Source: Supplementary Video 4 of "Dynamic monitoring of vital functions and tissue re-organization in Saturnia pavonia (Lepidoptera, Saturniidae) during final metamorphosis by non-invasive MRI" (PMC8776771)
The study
The authors use high-resolution MRI (9.4 T) to follow living male and female pupae of Saturnia pavonia during the last days before the adult moth emerges, looking at anatomy, water, fat and internal activity.

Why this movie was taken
It is a time-resolved recording of an untreated female pupa, removed from its cocoon, held in foam and scanned upright. It is a single greyscale panel showing what appears to be one coronal slice, thorax at the top and tip of the abdomen at the bottom. There are no dyes or markers: tissue or liquid rich in water or fat is bright, air is dark. According to the paper, eggs fill most of the abdomen in late female pupae, flight muscles lie in the thorax, and the gut holds bright liquid and dark sediment; nothing is labelled in the frames. 240 frames cover 2 h (about 30 s per frame). No clock or scale bar; the exact pupal day is not given.

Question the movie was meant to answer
What, if anything, changes inside the living female pupa over this period, where, and with what timing?

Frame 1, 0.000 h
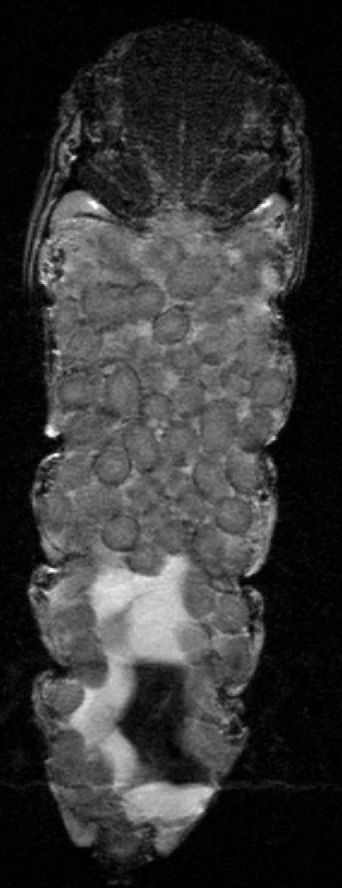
This is a female moth nearly finished building her adult body inside the pupal case. The pupa does not feed; stored reserves have supplied the flight muscles and the eggs, and its waste collects in the hindgut as meconium, which moths typically void around emergence. Haemolymph, moved by the heart and abdominal contractions, bathes the organs directly.

Development looks far advanced. Flight muscle fills the thorax as dark blocks on either side of the midline, with what are probably the folded wings layered along its flanks. Rounded eggs, many with distinct rims, pack the abdomen almost from the waist to the tip, the bright material between them probably being haemolymph and remaining fat body. In the rear segments, a large sac, probably the hindgut, pushes the eggs aside. Its bright liquid lies above dark material with a flat, level top, as expected of sediment settled under gravity; trapped air should rise instead. Fainter boundaries divide the neighbouring bright liquid, so it may occupy more than one compartment.

The recording asks whether gut contents, eggs or muscles shift during two hours, and whether any activity is steady or episodic. At 30 s per frame, individual heartbeats will be averaged out. The level sediment suggests a recently undisturbed gut, but one frame cannot establish rest.

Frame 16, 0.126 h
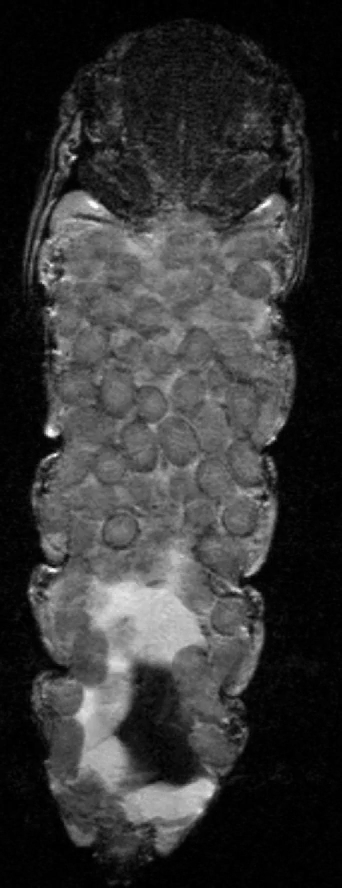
The pupa's abdomen is mechanically active, and its activity so far is uneven. For about six and a half minutes the eggs shift only modestly, most keeping their neighbours as individual profiles enter or fade, while the dark sediment bobs: its upper and lower edges move together along the body axis by up to about a third of an egg's diameter. Then, within about the last minute, eggs change from the waist to the rear segments, and the hindgut is remoulded: eggs now press into its flank beside the upper sediment, and the liquid above has a new outline. Such fast, widespread change cannot be growth; eggs are moving within or through the imaged slice.

The thorax and segment outlines barely change, so the whole pupa has not visibly slipped. Probably a brief abdominal contraction displaced haemolymph and the ovarioles holding the eggs, squeezing the compliant gut; contraction of the gut wall itself may contribute, and the bobbing before it could be gut-wall movement or pulsing haemolymph.

The sediment stays dark and largely unmixed, with no visible voiding, but its moving edge weakens my earlier reading of its level top as a sign of recent quiet.

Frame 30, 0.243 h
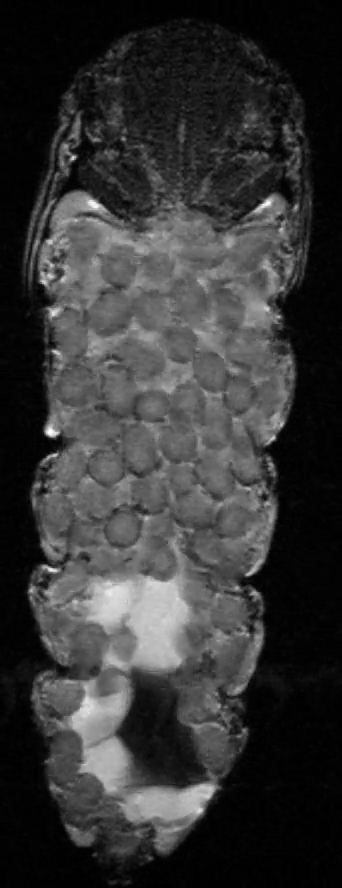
The abdomen is alternating between movement and relative quiet, which favours episodic contractions over steady drift. The earlier disturbance carries on for about another minute, bringing an egg profile sharply into the hindgut liquid. For roughly the next three and a half minutes the gut outline and rear eggs nearly hold still, although eggs nearer the waist still shift and a bright, probably haemolymph-filled gap opens between mid-abdominal eggs. A second bout then starts by 0.226 h: eggs are reshuffled from the waist backward, and the liquid above the sediment narrows as tissue, probably eggs, encroaches from one flank.

Abdominal muscle is probably pushing haemolymph and ovarioles around, with the soft gut yielding, but gut-wall contraction remains possible. Narrowing in one slice need not mean lost volume, and no voiding is visible.

The sediment stays dark and unmixed, and thin partitions beside it persist through both bouts, strengthening the case for folds or separate compartments. Thorax and segment outlines hold their positions.

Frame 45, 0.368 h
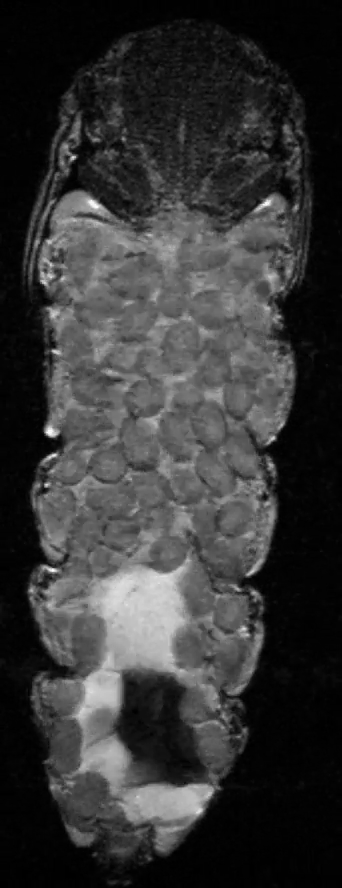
The pupa's rear abdomen rests for about six minutes and then moves abruptly again, in a third bout. Between 0.243 and 0.351 h the rear eggs and hindgut outline nearly hold still, and one egg profile beside the upper liquid only slowly fades, as if drifting out of the slice. By 0.368 h that liquid has broadened into one rounded pool, the divide across it is gone from this plane, and eggs are rearranged from the waist backward. The abdominal wall is probably contracting, with the gut yielding passively, though gut muscle could contribute.

The three bouts began roughly six and then nine minutes apart, so they recur, but three events are too few, and too unevenly spaced, to call a rhythm. Eggs near the waist keep shifting and look smeared during the rear's rest, so a second, more continuous movement may act there, perhaps haemolymph pumping.

The lower oblique partition survives, whereas the upper divide was probably a deformable fold or squeezed tissue. The sediment remains unmixed, no voiding is visible, and the thorax stays put.

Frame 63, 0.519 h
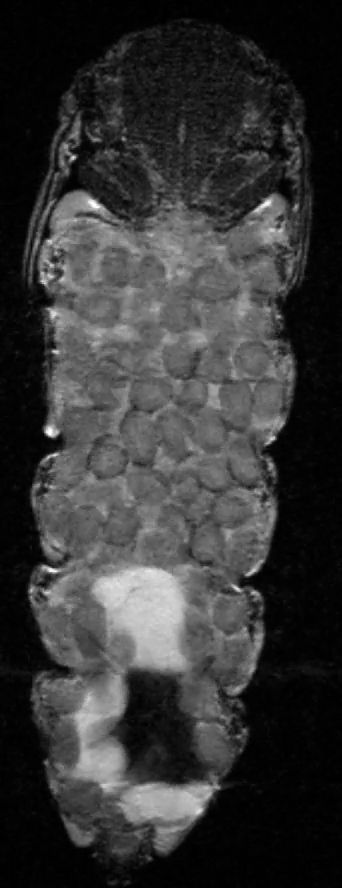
A fourth bout of abdominal movement begins between 0.494 and 0.519 h, strengthening the case for recurring motor activity, with onsets now roughly six to nine minutes apart. The third bout settles by about 0.393 h, leaving bright, probably haemolymph-filled gaps between eggs in the front abdomen. For the next six minutes the hindgut and rear eggs stay nearly fixed. The front does not: its eggs jump near 0.42 and again near 0.45 h, almost as strongly as in a bout, while the rear changes little. Slow settling cannot make such sudden steps, so a local push acts on the front, though its source is hidden.

Then eggs rearrange from waist to hindgut. An egg intrudes into the liquid beside the upper sediment, the pool narrows, and the oblique partition blurs. Straight cuts across some eggs suggest movement during acquisition. Abdominal muscle contraction again best explains this spread, with gut muscle possibly contributing. In males filmed for the same study, air sacs are compressed every few minutes in what its authors label active ventilation; these bouts might serve the same end, but no air-sac change is seen here. The sediment remains dark, no voiding is visible, and the thorax holds still.

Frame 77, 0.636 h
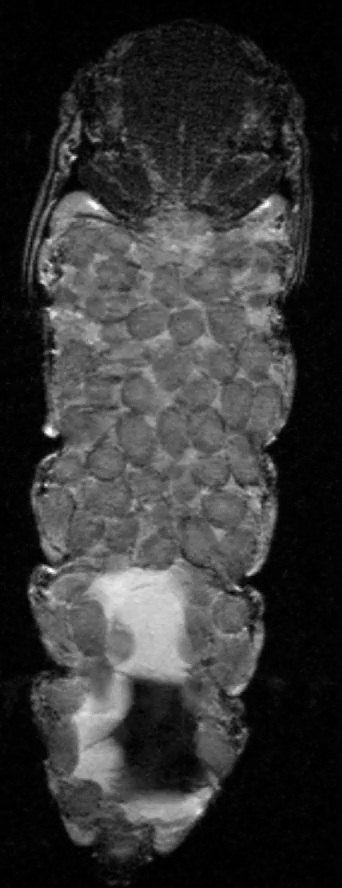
The rear abdomen rests for about five to six minutes, then the hindgut contents shift tailward between 0.619 and 0.636 h, probably at the start of a fifth bout. That would be about seven and a half minutes after the fourth, within the earlier six-to-nine-minute range, but so far the change is milder.

The fourth bout settles by 0.536 h, and the oblique partition is sharp again, so its blurring was probably motion, and it is likely a real wall or fold. The egg indenting the upper liquid stays put throughout the rest; the tissue does not simply spring back once movement stops.

At 0.636 h both the upper and lower edges of the sediment reach their furthest tailward position so far, about a quarter of an egg's diameter beyond the minute before, and the bright pool beneath it thins, while neighbouring rear eggs largely hold position. Abdominal pressure or hindgut muscle could cause this; the local pattern makes gut-wall action more plausible than before. The lower pool may be a separate gut fold or haemolymph.

Eggs nearer the waist keep shifting during the rear's rest, with a sharper jump near 0.61 h. The sediment remains unmixed, with no visible voiding, and the thorax stays still.

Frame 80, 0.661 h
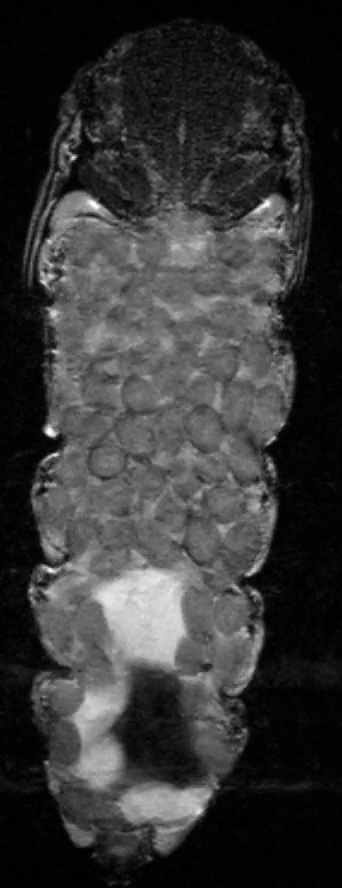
The fifth bout is confirmed: the hindgut shift at 0.636 h grows over about 90 seconds into movement of the whole abdomen, so onset spacing stays within roughly six to nine minutes. The sequence is stepwise. By 0.644 h the sediment has moved back toward the head, its upper edge rounding and the bright pool beneath it thickening, while most rear eggs keep their places. Eggs then shift through the mid-abdomen, and by 0.661 h the egg that had indented the upper liquid since the fourth bout has gone from this plane, while another profile sharpens on the opposite flank. Toward the waist, egg outlines smear into one another.

This tailward then headward movement suggests pressure building and being released, or a gut-wall wave. The gut's early lead keeps gut muscle plausible, but the later spread again favours abdominal contraction; the two may act together. The oblique partition blurs as it did in the fourth bout. The sediment stays largely unmixed, no voiding is visible, and the thorax and segment outlines hold.

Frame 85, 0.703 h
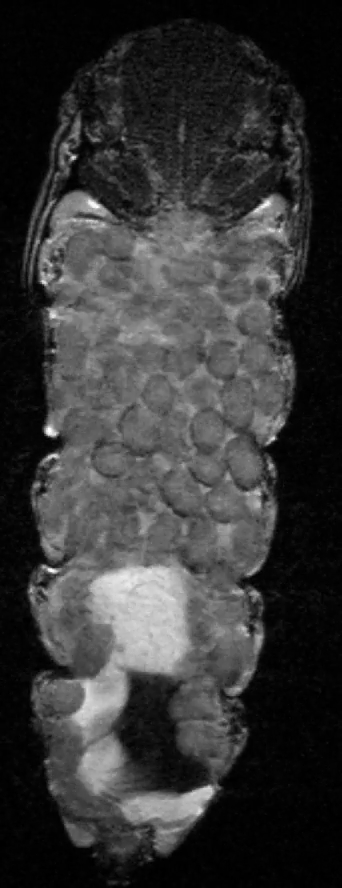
The fifth bout runs on instead of settling: the abdomen has now been moving for about four minutes since its onset, longer than earlier bouts, so bout length appears more variable than onset spacing. Some frames show a partial lull, with the oblique partition sharp by 0.669 h, but the eggs and gut keep changing.

By 0.678 h eggs on one flank bulge into the sediment and its upper edge slopes. They partly withdraw by 0.686 h as the sediment widens and its top straightens, then press in again by 0.695 h. Two rounded profiles still indent it at 0.703 h, while the upper liquid broadens and the eggs beside it blur or leave the plane. This push, release and push suggests repeated contractions within one bout, probably of abdominal muscle squeezing a yielding gut, though gut muscle may contribute.

Eggs also rearrange through the mid-abdomen. Faint streaks at the sediment's base could be slight stirring or wall folds, but most stays unmixed. No voiding is visible, and the thorax holds still.

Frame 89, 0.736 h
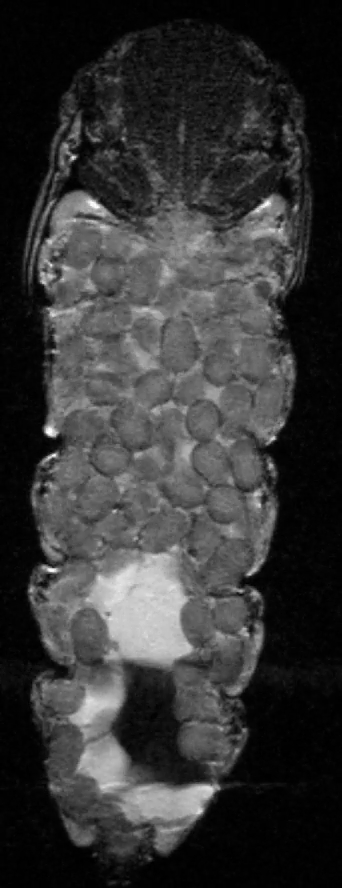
The fifth bout ends here: the pupa makes one more large rearrangement by 0.711 h, and the rear abdomen has nearly settled by 0.720 h, so this bout lasted roughly five to six minutes. In that last movement, eggs close in on the upper liquid from both flanks and a grey profile, probably an egg, squeezes the bright neck linking it to the side pool. Abdominal contraction probably drove eggs and haemolymph against the soft gut.

From 0.720 h the rear eggs hold their new places, again without springing back. The front abdomen settles more slowly: egg profiles sharpen and bright, probably haemolymph-filled gaps open between them toward the waist, as after the third bout. This favours passive redistribution there over continuous pumping.

The sediment's upper edge still blurs and tilts slightly, perhaps through particle settling or residual gut-wall movement. The streaks at its base soften without wider mixing, so any stirring was slight. The oblique partition stays sharp, no voiding is visible, and the thorax is still.

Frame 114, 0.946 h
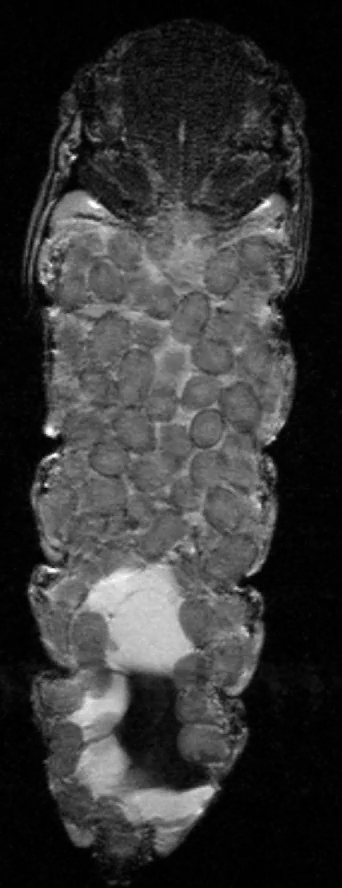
The pupa's abdomen breaks its rhythm. After the long fifth bout, the rear stays free of any large rearrangement for roughly ten minutes, until a sixth disturbance between 0.879 and 0.912 h. Onsets are then about 15 to 16 minutes apart, roughly double the earlier spacing, so the bouts are not regularly timed. A longer rest after unusually prolonged activity is possible, but one case cannot show a link.

Rest is not complete stillness. An egg profile slowly encroaches on the sediment's upper shoulder, while farther forward a large midline egg fades from the slice as another enters. Drift this prolonged makes simple settling after a bout less convincing; weak pumping of haemolymph may contribute.

By 0.912 h eggs blur and rearrange from waist to hindgut, and one presses into the side pool's neck, again suggesting abdominal contraction. By 0.946 h front eggs sharpen and bright gaps reopen. The sediment keeps much the same width and stays largely unmixed; no voiding is visible, and the thorax stays still.

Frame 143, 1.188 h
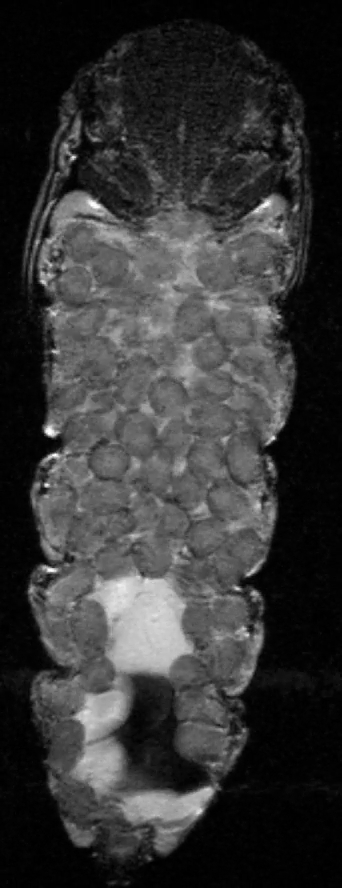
The pupa's rear abdomen rests and is then reworked in two further bouts, while the eggs toward the waist rearrange throughout. Until about 1.029 h the rear eggs hold their places, but the sediment between them does not: its upper and lower edges shift together, tailward and headward, by up to about a quarter of an egg's diameter, often reversing from one frame to the next. Movement confined to the gut contents points to the gut wall or to pulsing haemolymph rather than abdominal squeezing; 30 s sampling may hide a faster rhythm.

A mild seventh bout follows, centred near 1.05 h, about nine minutes after the sixth: eggs move and tissue presses into one shoulder of the upper liquid. A stronger eighth begins near 1.17 h, only about seven minutes later: eggs push into the liquid's front and flank, and a rounded egg closes the side pool's neck in this slice. Abdominal contraction probably drives eggs against the yielding gut. A divide across the upper liquid becomes clear again, supporting a flexible fold.

Bright, probably haemolymph-filled space widens near the midline by 1.188 h. The sediment stays largely unmixed, no voiding is visible, and the thorax holds still.

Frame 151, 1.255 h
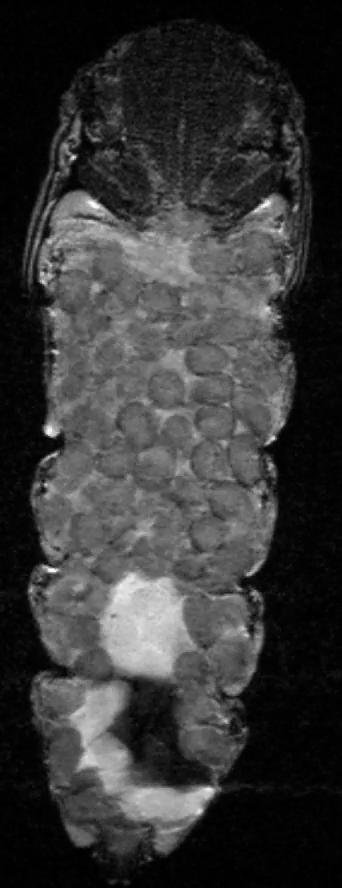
The pupa's rear abdomen rests for at least two and a half minutes, then begins another bout between 1.230 and 1.247 h. During the rest, the rear and mid-abdominal eggs hold their places while eggs just behind the waist keep changing position, so movement there again does not need a rear bout.

The bout then reshuffles eggs from waist to hindgut. The upper liquid loses its side lobe and divide, leaving a narrower, rounded pool, as expected if abdominal contraction drives eggs against a yielding gut. By 1.255 h the side pools are remoulded around a shifted partition, and the lower one seems to reach the tail pool. That hints at one folded space, though tissue moving through the slice could look similar. Meanwhile, eggs clear part of the front abdomen, leaving bright, probably haemolymph-filled space behind the thorax.

This ninth bout starts only about four to five minutes after the eighth, the shortest spacing so far, so the timing remains irregular. The sediment stays largely unmixed, no voiding is visible, and the thorax holds still.

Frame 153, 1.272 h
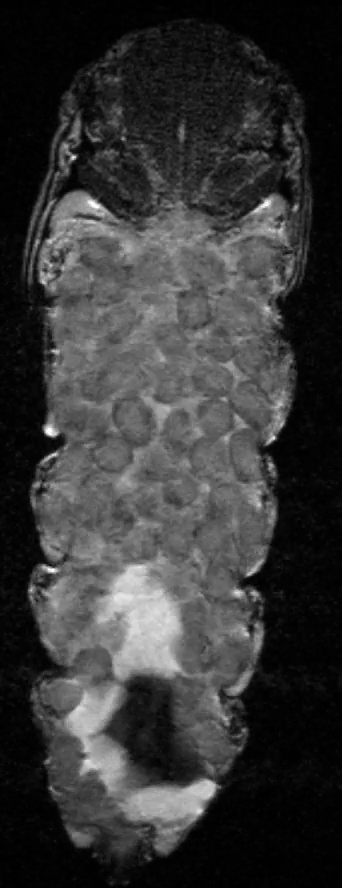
The pupa's current bout continues, and within a minute the abdomen has been rearranged again from waist to hindgut. By 1.264 h front eggs smear together and grey tissue moves into the bright space behind the thorax, so that clearing was brief; by 1.272 h eggs sharpen there in new positions. This reversal suggests haemolymph and eggs being pushed back and forth by abdominal contractions.

The upper hindgut liquid stretches headward while an egg-like profile enters one flank, first faint, as if only partly in the slice, then distinct. By 1.272 h tissue also presses in from the opposite flank, narrowing the pool. Beside the sediment, by contrast, eggs draw back and the dark mass widens, so pressure on the gut is probably uneven, though gut muscle could contribute.

A short midline streak between the flight muscles is brighter than at 1.255 h, but it flickers from frame to frame throughout, so this is no response to the bout. Evenly spaced copies of it crossing the thorax fluctuate too, the usual MRI sign of pulsing flow, so it is probably the aorta carrying haemolymph. The muscles themselves hold still, and no voiding is visible.

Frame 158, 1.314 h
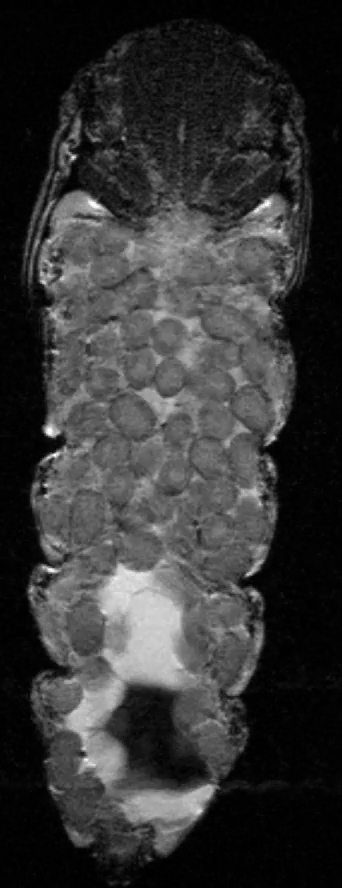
The pupa's bout winds down: the rear abdomen is still being reworked at 1.280 h, slows by 1.289 h and nearly settles from 1.297 h, giving a bout of roughly three to four minutes. In its last minute the sediment's upper edge sinks tailward by about a quarter of an egg's diameter while its lower edge hardly moves, so the dark mass becomes shorter; after the eggs drew back from it, it has probably spread sideways. As movement stops, an egg settles against the head end of the bright upper pool and others press into the sediment's flank. Farther forward, eggs sharpen and bright, probably haemolymph-filled gaps open between them; the eggs nearest the waist keep changing until about 1.305 h.

The quiet reveals a thin, smoothly arched boundary separating the main pool from a brighter cap. I called this divide a flexible fold, but it may be the hindgut wall itself, with haemolymph outside. Eggs bordering the cap would fit, since they lie in the body cavity, although a second gut compartment remains possible.

The thoracic midline streak keeps flickering after the bout as during it. The sediment stays unmixed, with no visible voiding.

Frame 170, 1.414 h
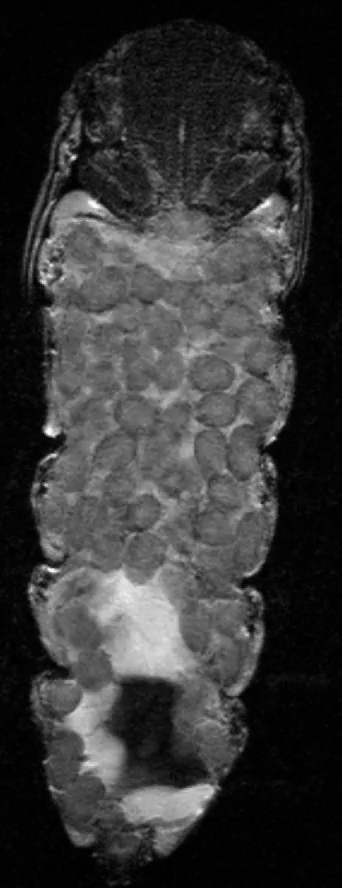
The pupa's rear abdomen rests for about five minutes, then starts a new bout between 1.381 and 1.397 h, roughly nine minutes after the last onset. While the rear eggs nearly hold still, the sediment's upper edge climbs back headward by about a sixth of an egg's diameter, recovering much of its recent sinking, perhaps as gut-wall tone or surrounding pressure returns. Eggs behind the waist keep sliding and fading in and out of the slice, and by 1.381 h the change reaches the mid-abdomen, again showing movement there without a rear bout.

Eggs then rearrange from waist to hindgut. By 1.414 h an egg-like profile squeezes the neck between the upper liquid and side pool, and tissue on the opposite flank narrows the sediment. A bright, probably haemolymph-filled space reopens across the front abdomen, as at 1.255 h, so abdominal contractions may repeatedly drive fluid toward the waist.

The arched boundary persists through the rest but is lost once movement starts, so it is still unclear whether it is gut wall or fold. The sediment stays largely unmixed, no voiding is visible, and the thorax holds still.

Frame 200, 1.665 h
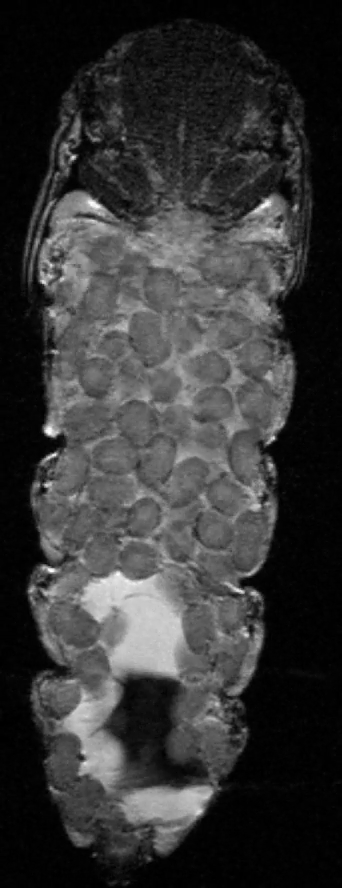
The pupa's abdomen goes through another cycle of rest and movement. The previous bout fades by 1.439 h, flares briefly once more near 1.45 h and has settled by 1.464 h; the rear eggs then nearly hold still through 1.540 h. By 1.582 h they have been reworked: tissue draws back from the upper liquid's head end, and an egg-like profile presses into its flank. By 1.590 h another rounded, grey profile, probably an egg, bulges into the lower flank of the sediment and stays there. This onset comes roughly 11 to 12 minutes after the last, consistent with recurrent but loosely timed abdominal contractions.

During the rear's rest, eggs close the bright, probably haemolymph-filled space behind the thorax and keep trading places, so the front again moves independently. After the bout, a large oval egg and several neighbours there persist from 1.623 to 1.665 h, so this motion slackens at times.

The smooth arch between the main pool and its brighter cap is clear again by 1.665 h. Its return favours a lasting membrane, hindgut wall or fold, over chance tissue contact. The sediment stays largely unmixed, no voiding is visible, and the flight muscles hold still.

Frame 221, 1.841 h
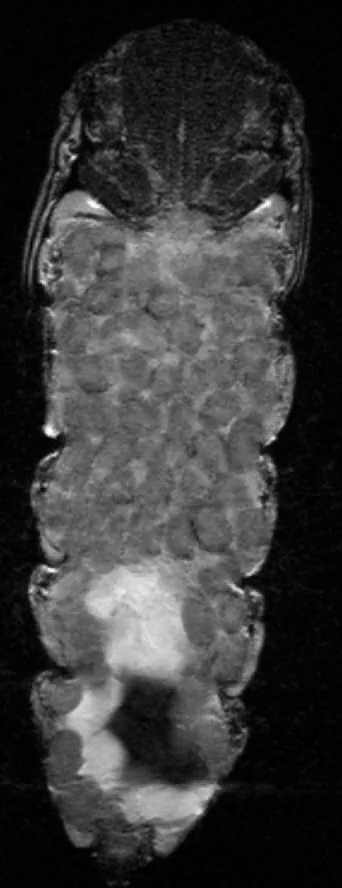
The pupa's rear abdomen takes a long rest, then a new bout catches almost the whole abdomen in motion. From 1.665 to 1.808 h the flanking rear eggs and the arched boundary largely persist, but the sediment keeps bobbing, its upper and lower edges shifting together by up to about a fifth of an egg's diameter. Two weak disturbances near 1.72 and 1.75 h move mid-abdominal eggs without remodelling the hindgut. By 1.841 h egg rims dissolve from waist to hindgut, the upper pool's edges and arch blur, and the tissue beside the sediment smears into it. The thorax stays sharp, so this is probably abdominal contraction during acquisition rather than whole-body slipping.

The onset falls roughly 15 to 16 minutes after the last full bout, again about double the early spacing; the weak intervening movements suggest that bouts vary in strength as well as timing.

The front does not share the rest: the large oval egg near the midline fades from the slice by 1.757 h, and a bright, probably haemolymph-filled gap opens behind its former place at 1.782 h, then shrinks. This exchange again fits weak local pumping. The sediment stays dark, and no voiding is visible.

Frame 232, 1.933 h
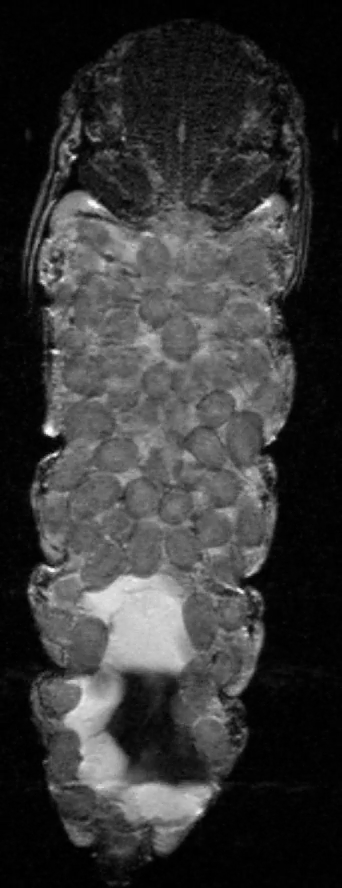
The pupa's last bout is brief: the rear abdomen has settled by 1.858 h, at most about three minutes after onset, against five to six minutes for the fifth. It remoulds the hindgut nonetheless. The egg that had closed the side pool's neck leaves this plane and the bright side liquid expands by about a third, while the rounded profile that had bulged into the sediment's lower flank withdraws and the dark mass broadens there. Egg rims sharpen from waist to hindgut as movement stops, confirming that their loss at 1.841 h was motion. The arched boundary across the upper liquid also returns, again favouring a lasting membrane, and the eggs flanking that liquid then stay put for over four minutes.

The front keeps moving through this rest. Two oval eggs near the midline stay paired until 1.900 h, then the forward one fades and an egg profile reappears there by 1.933 h. Meanwhile tissue fills the bright, probably haemolymph-filled gap behind the thorax, and an egg comes to occupy it. This reversible exchange fits local haemolymph pumping, though the driver remains unseen. The sediment stays largely unmixed, no voiding is visible, and the flight muscles hold still.

